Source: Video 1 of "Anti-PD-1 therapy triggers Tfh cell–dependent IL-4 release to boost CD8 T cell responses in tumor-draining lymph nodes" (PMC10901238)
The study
The authors use mice carrying subcutaneous tumours to ask whether and how anti-PD-1 antibody treatment acts in the lymph node that drains the tumour, as opposed to in the tumour itself.

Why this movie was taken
It belongs to the part examining T cells and dendritic cells in intact lymph nodes early after treatment. CD11c-eYFP mice received MC38-OVA tumour cells (which express the antigen OVA); 10 days later they were given naïve GFP-expressing OT-I CD8+ T cells, which recognise OVA, with or without anti-PD-1 (250 µg, i.v.). Nodes were imaged by two-photon microscopy on day 2. Magenta: OT-I T cells; cyan: CD11c reporter-positive cells, labelled dendritic cells. Three panels, left to right: tumour-free mouse; tumour-bearing, no treatment; tumour-bearing, anti-PD-1. White circles are drawn in the two right panels; their meaning is not stated. Frames are maximum projections, typically of a 63 µm thick volume (7 µm steps) scanned every 30 s. The printed clock runs from 0 to 29 min. No scale bar is visible.

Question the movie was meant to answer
How do the OT-I T cells move and behave relative to dendritic cells in each of the three conditions?

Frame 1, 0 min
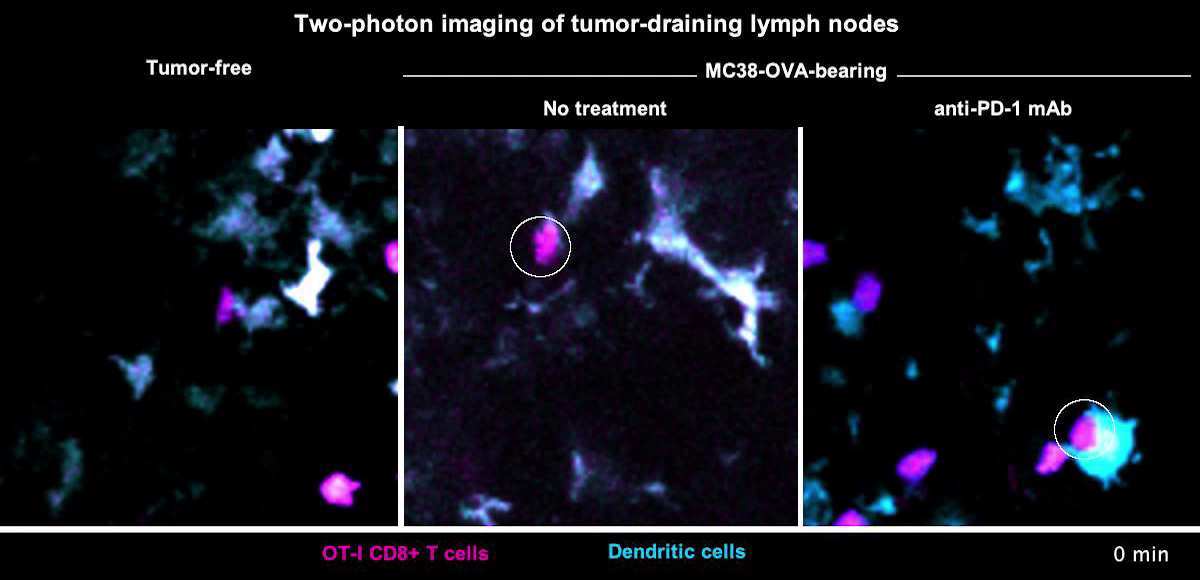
In these lymph nodes, CD8+ T cells search dendritic cells for the peptide–MHC complex that fits their receptor. In other lymph-node studies, naïve T cells crawl through the T zone at roughly 10 µm/min, touching dendritic cells for minutes; recognising antigen makes them slow or stop and hold on. OT-I cells recognise an OVA peptide on H-2Kb, which should be available only where MC38-OVA antigen drains, so the tumour-free node shows search without cognate antigen. T-cell receptor signalling induces PD-1, and PD-L1, which dendritic cells can carry, then engages it to dampen receptor and CD28 signals. The movie asks whether blocking PD-1 changes these encounters.

At the start, dendritic cells in all three nodes extend branched processes that OT-I cells could scan. In the tumour-free node, one OT-I cell already abuts a dendritic cell, so proximity alone does not show recognition. The circled untreated cell is elongated and lies just beside a dendritic cell. With anti-PD-1, the circled cell is pressed against a large, bulky CD11c-reporter cell, with a second OT-I cell close by; more OT-I cells occupy this field, though one small field cannot establish expansion. Because depth is projected, overlap may not be contact; only persistence over time can separate scanning from stable engagement.

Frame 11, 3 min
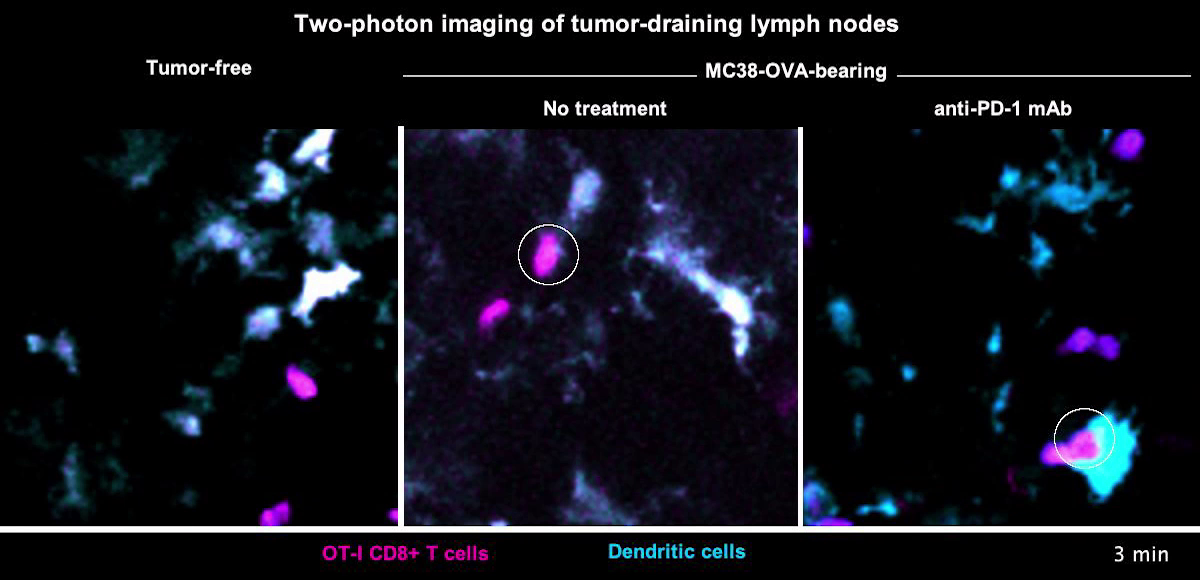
In the tumour-free node, OT-I cells are searching without committing. The cell that abutted a dendritic cell slides across it, changes shape repeatedly and is clear of it by 3 min, while another leaves the field. Such brief contact fits scanning without a cognate OVA peptide.

In both tumour-bearing nodes the circled cell stays put, and each circle shifts only slightly with its cell, so the circles probably mark tracked T cells. The untreated cell remains just beside its dendritic cell while a second OT-I cell crawls up from below. With anti-PD-1, the circled cell keeps its place on the bulky dendritic cell, and its neighbour now abuts it or overlaps it in projection.

In other studies, receptor signalling raises calcium and strengthens LFA-1–ICAM-1 adhesion, halting crawling; these cells may be doing that. Other OT-I cells in the treated node still migrate, so PD-1 blockade has not arrested them all. Three minutes cannot yet distinguish the two tumour-bearing conditions.

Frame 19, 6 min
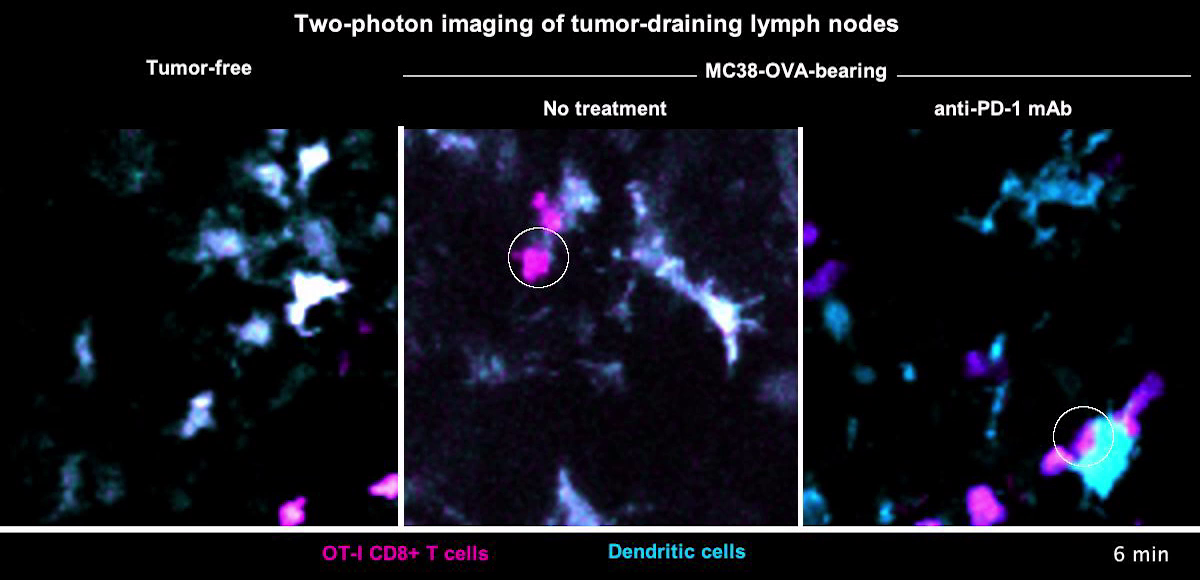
In the treated node, the bulky dendritic cell is becoming a gathering point: the circled OT-I cell and its neighbour hold their places while two OT-I bodies come in from above. One is at the dendritic cell's upper edge by about 4 min, the other follows behind, and by 6 min the two join in projection as one stretched outline along that edge. In other nodes, CD8+ T cells cluster on antigen-bearing dendritic cells, sometimes guided by CCR5 ligands, and may share cytokines such as IL-2. That could be happening here, but chance arrival in a field with more OT-I cells would look similar.

In the untreated node, the crawling OT-I cell reaches the circled cell, merges with it in projection, then a cell emerges beyond it beside the dendritic cell. If the circle has kept the right identity, the newcomer passed while the circled cell stayed and became more compact, so holding position does not require PD-1 blockade.

In the tumour-free node, the central OT-I cell keeps reshaping, drifts near a dendritic cell and fades, probably leaving the imaged depth, consistent with continued search.

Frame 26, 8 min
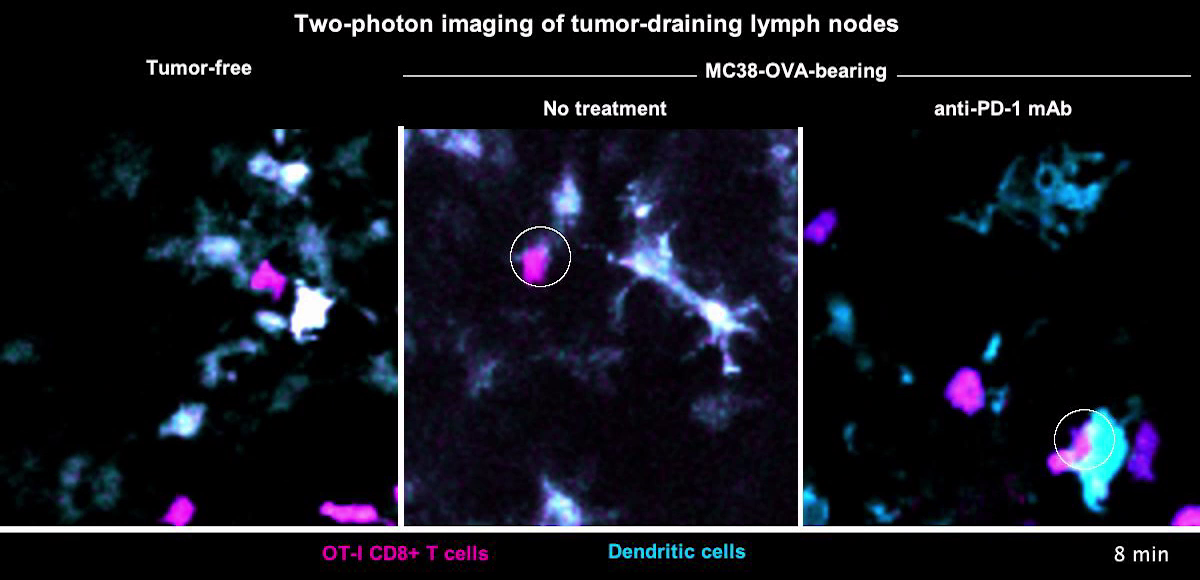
The clearest contrast now is between scanning and holding. In the tumour-free node, an OT-I cell appears at one edge of the brightest dendritic cell, passes across it in projection and emerges on the opposite side, moving on toward another dendritic cell, all within about two minutes. It is probably the cell that had faded, returning from the edge of the imaged depth. Presumably no peptide–MHC there triggers its receptor strongly enough to stop it.

In the untreated tumour-bearing node, the passing OT-I cell moves along the neighbouring dendritic cell and disappears, while the circled cell stays, so two OT-I cells in the same neighbourhood behave differently.

With anti-PD-1, the circled cell and its close neighbour still hold the bulky dendritic cell. One arrival slides round to its far flank and now seems slightly separated, which weakens my "gathering point" reading: it may only be scanning. A small OT-I body also moves down over the dendritic cell's newly lengthened lower part and is dimming by 8 min. It could be a second cell crossing above or below, or a protrusion of the circled cell. Dendritic cells keep reshaping their processes, so stable contact here does not require a motionless partner.

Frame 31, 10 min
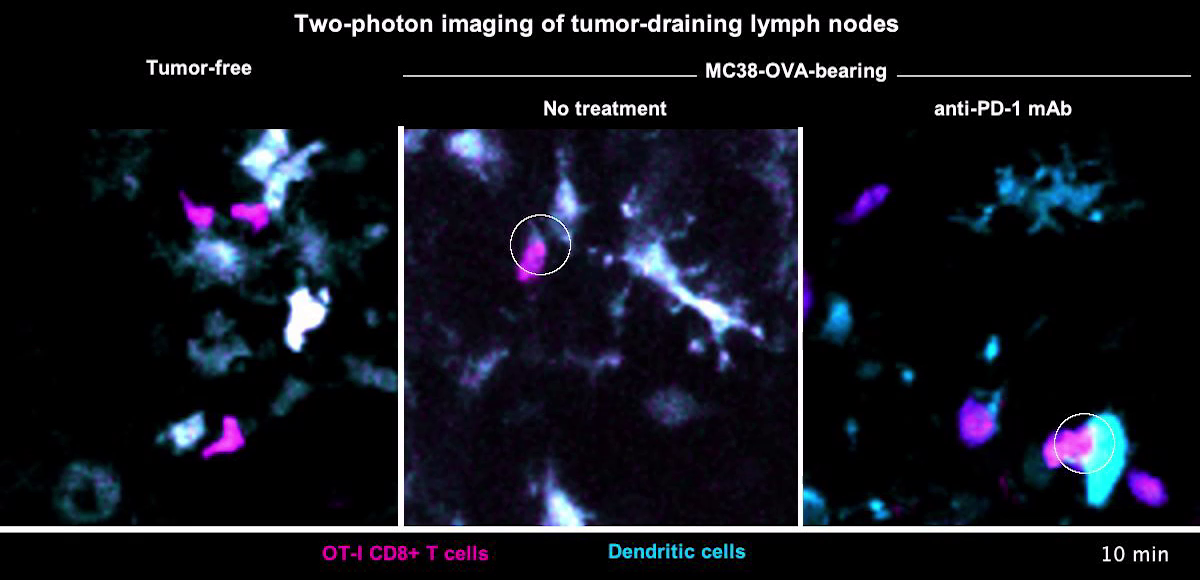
OT-I cells in the tumour-free node are sampling dendritic cells in succession. The central cell passes the edge of one dendritic cell and reaches the next within two minutes. That next dendritic cell has meanwhile extended a process toward it, so its own probing probably helps make the encounter. A second OT-I cell enters and crawls toward the same area, while a third comes up beside another dendritic cell.

In the untreated tumour-bearing node, the circled cell stretches but hardly moves, still linked in projection to a tapering dendritic process. Elongation without departure suggests tethering, perhaps through integrins, though weak motility would look similar.

With anti-PD-1, the circled cell and its neighbour keep their contact, while the newcomer slips along the dendritic cell's flank and pulls away, supporting brief scanning. Another, rounded OT-I cell lingers beside a small CD11c-positive structure.

Both circles now sit nearer the T cell–dendritic cell interface, so they may mark contacts rather than tracked T cells.

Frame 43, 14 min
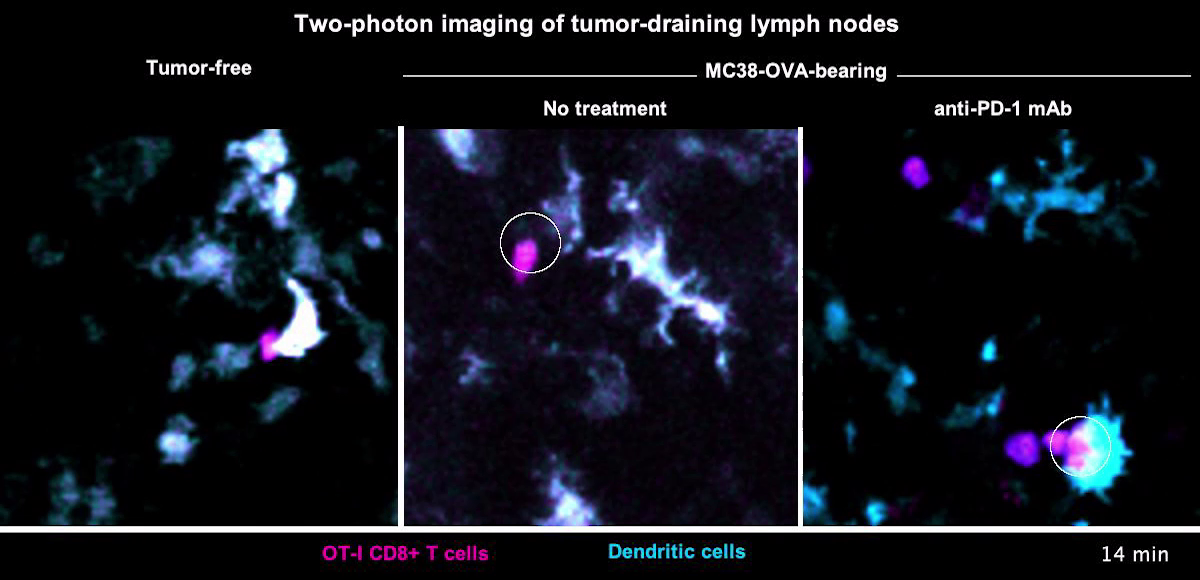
With anti-PD-1, the bulky dendritic cell keeps its T-cell partner while others come and go. The earlier newcomer crawls out of the field by about 12 min, so it was scanning. A third OT-I body appears on the outer side of the holding pair at about 11 min, stretches away from the dendritic cell, dims, then brightens and rounds up again next to the two holding cells by 14 min. The rounded OT-I cell that had lingered nearby is still fading out when this body appears, so they are probably different cells; the third more likely separated from behind the pair or rose from another depth. The dendritic cell meanwhile retracts its long body and sprouts short spikes all round. This actin-driven remodelling might reflect T-cell engagement, for example through CD40, but the tumour-free node's brightest dendritic cell also reshapes markedly.

In the untreated node, the circled cell shortens and stays while the main dendritic process draws back and a gap opens. A fainter CD11c-positive patch still overlaps the cell, so tethering by a fine process remains possible.

In the tumour-free node, all three OT-I cells leave the imaged volume by 13 min; one then appears against the brightest dendritic cell, consistent with rapid turnover of encounters.

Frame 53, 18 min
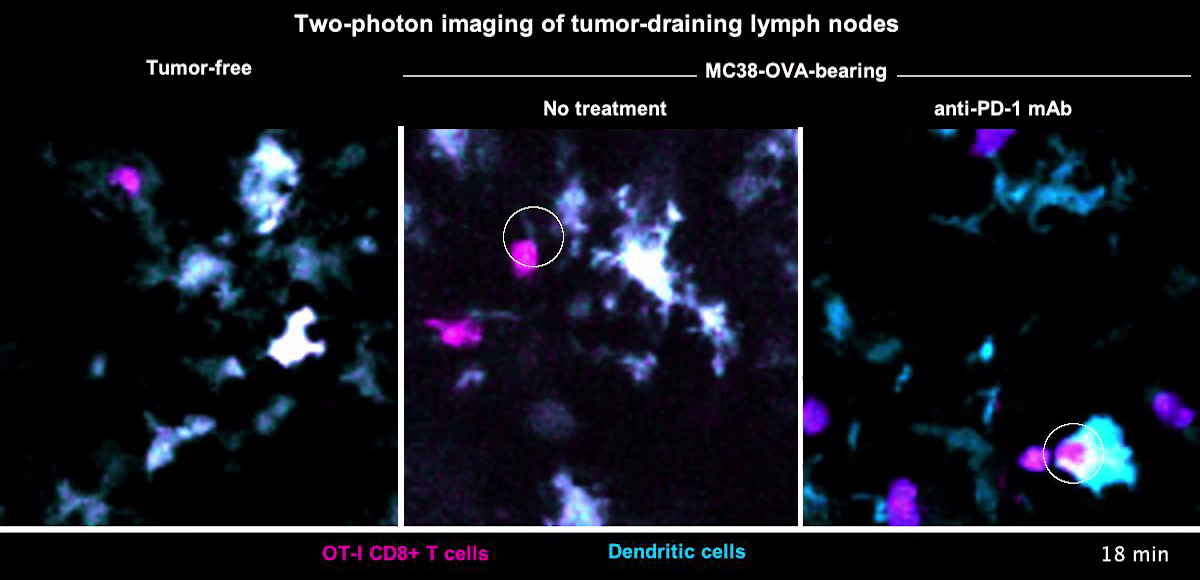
OT-I cells in the tumour-free node keep making brief, serial contacts. One leaves the brightest dendritic cell, its tail stretching back to that cell before letting go, as expected when the front crawls on and the uropod releases last. A second reaches the same dendritic cell from the other side and is gone within about two minutes, while a third crawls to a fainter dendritic cell.

With anti-PD-1, the circled cell has now held its dendritic cell for 18 min. The third cell briefly forms a chain with the neighbour, then pulls away and disappears. The neighbour stays but lies behind the circled cell, so it may be held by T cell–T cell adhesion rather than by the dendritic cell. The dendritic cell loses its spikes and smooths while still engaged, weakening my suggestion that engagement drove them.

In the untreated node, the circled cell remains stationary without visible dendritic contact, while another OT-I cell crawls in, so this region still permits migration.

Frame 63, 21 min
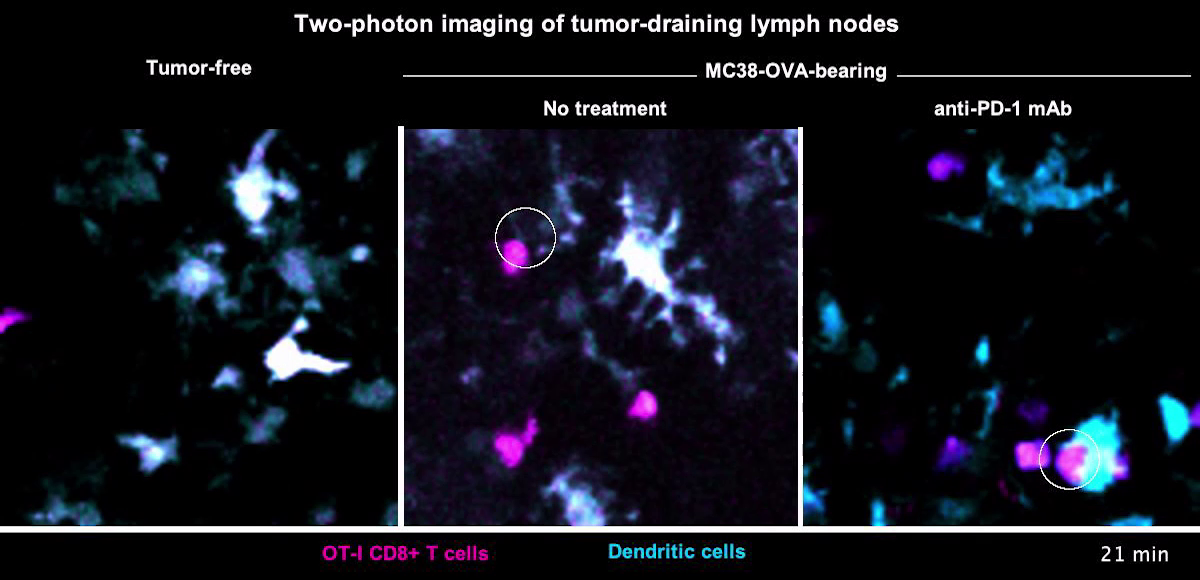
Passing OT-I cells are again separating from those that hold. With anti-PD-1, the circled cell has kept its dendritic cell for 21 min and its neighbour remains behind it. Another OT-I cell comes up toward the pair, stops short and fades. OT-I signal also extends from the circled cell across the dendritic cell from about 18 min and breaks out on the far flank by 21 min. Because the two signals are joined in projection, this could be a broad protrusion of the circled cell or a second cell lying above or below; an OT-I cell that had been moving on that side faded shortly before.

In the untreated node, the circled cell stays compact, and a faint CD11c-positive strand seems to reach its upper side. I should therefore soften my "without visible contact" reading: a thin process may still tether it. The crawling cell, uropod trailing, turns sharply and heads away, so nearby tissue still supports motility. Another cell rises into view, slows and rounds near a dendritic process tip, too recently to call arrest.

In the tumour-free node, one OT-I cell overlaps the upper dendritic cell for about two minutes before fading, and others crawl past. The brightest dendritic cell shoots out a long process within about 30 s with no T cell touching it, so such probing needs no visible T-cell contact.

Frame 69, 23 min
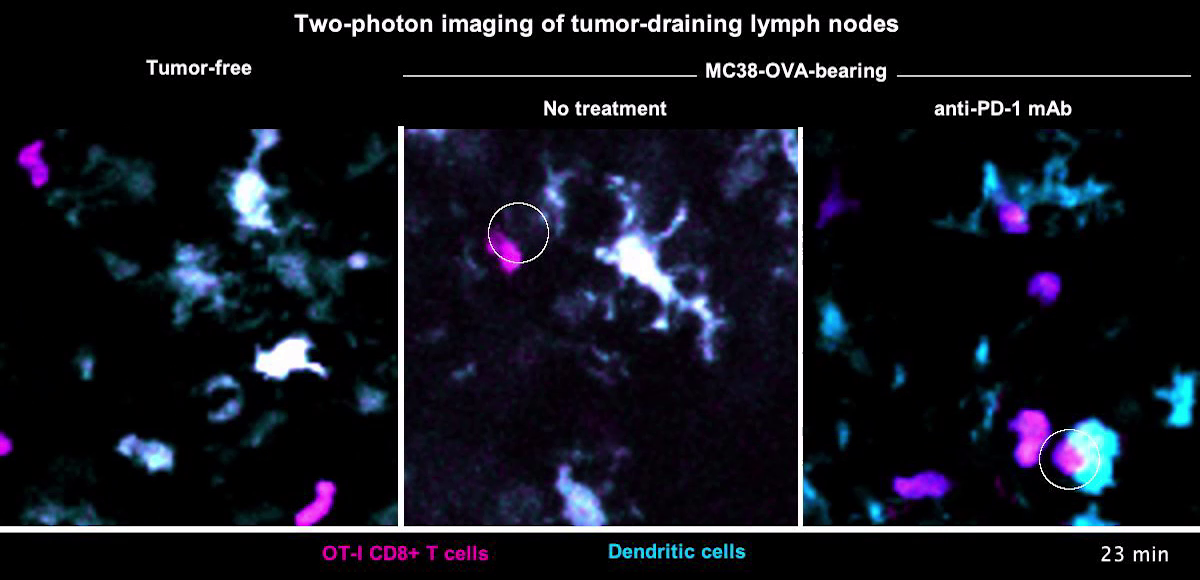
With anti-PD-1, the circled OT-I cell has now held its dendritic cell for 23 min, and the cluster is growing from the T-cell side. Another OT-I cell rises into view, brightens, and settles onto the neighbour, not the dendritic cell. This favours T cell–T cell adhesion; in other work, activated T cells form such clusters through LFA-1–ICAM-1 and exchange cytokines, though here crowding could bring them together. The OT-I signal on the dendritic cell's far flank is gone, so no lasting second engagement formed there. Elsewhere, an OT-I cell extends a protrusion to a branched dendritic cell, squeezes across its processes and rounds up on the other side within about 2 min, too soon to call scanning or capture.

In the untreated node, the circled cell stretches but stays. The rounded cell vanishes within one scan as the nearby process fades, probably a loss from the imaged depth, so its fate is unknown.

In the tumour-free node, OT-I cells enter and elongate while the brightest dendritic cell withdraws its long process.

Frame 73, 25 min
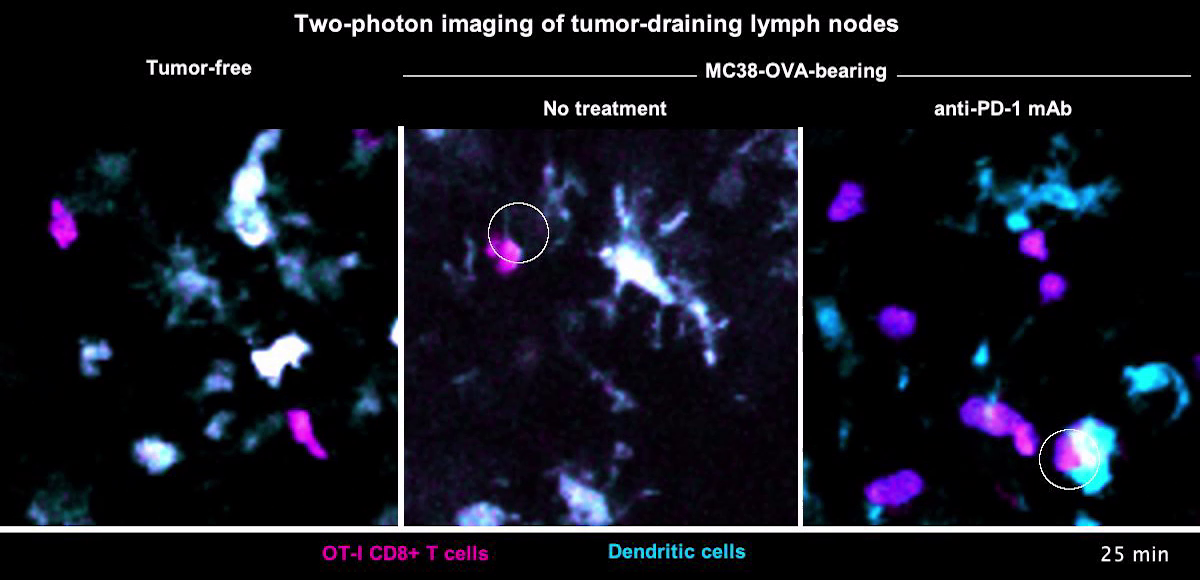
With anti-PD-1, the circled OT-I cell has held its dendritic cell for 25 min while the T cells behind it pull away. The recent arrival stretches outward over a thin CD11c-positive process, still joined to the neighbour, which thins as the gap to the circled cell widens. This weakens my reading of a growing cluster: the stable unit is one T cell on one dendritic cell, and the pair's link may be adhesion or just overlap. At the branched dendritic cell, the OT-I cell I left undecided backs off within about 2 min, leaving a bright knob of dendritic membrane, so that contact was probably scanning. Another cell brightens into view, probably from a different depth.

In the untreated node, the circled cell rounds up and stays, with CD11c signal now overlapping its edge, so intermittent contact with fine processes is possible.

In the tumour-free node, one OT-I cell crawls toward the brightest dendritic cell and another advances elsewhere; neither arrests.

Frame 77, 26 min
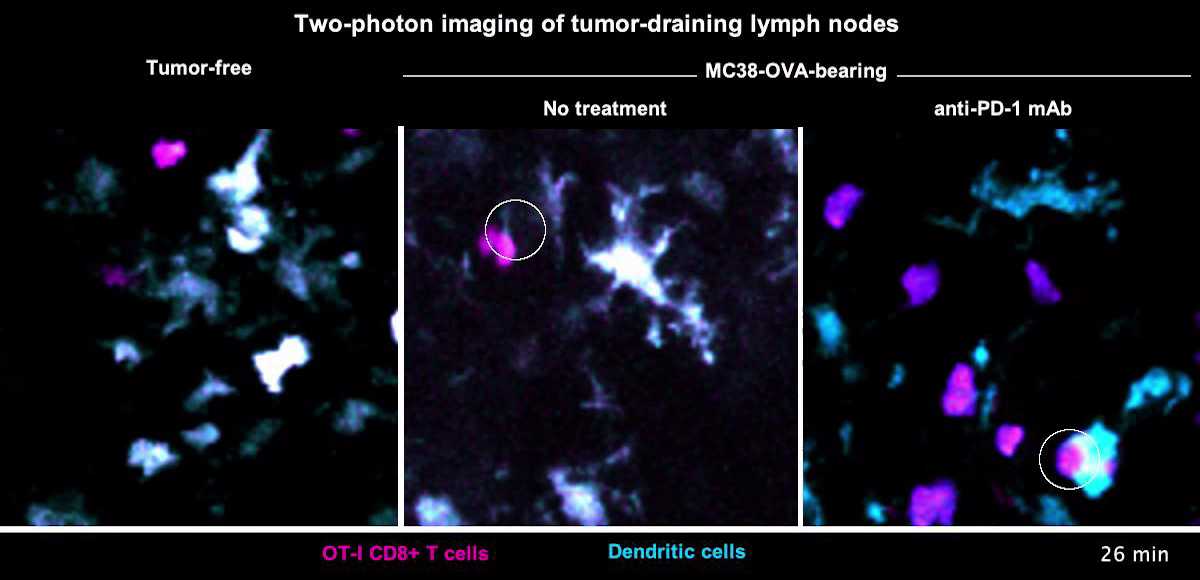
With anti-PD-1, the T cell–T cell association dissolves while the circled OT-I cell keeps its dendritic cell, now for 26 min. The recent arrival pulls off the neighbour within about a minute, changes shape and turns along the thin CD11c-positive process. The neighbour, left alone, neither follows nor rejoins the circled cell, so adhesion between these two T cells, if any, was brief. The association that lasts is with the dendritic cell, probably through peptide–MHC recognition and integrins, although nothing here reports either. OT-I signal again reaches that dendritic cell's far flank, joined in projection to the circled cell's own signal, but the last such signal did not persist. Near the branched dendritic cell, the membrane knob vanishes within one scan and the OT-I cell moves away, supporting brief contact.

In the untreated node, the circled cell shifts slightly but stays as the large neighbouring dendritic cell remodels its branches, so arrest still does not require PD-1 blockade.

In the tumour-free node, the cell heading for the brightest dendritic cell disappears without visible engagement. Another forks, probably testing paths, then fades beside a branched dendritic cell as a third comes into view.

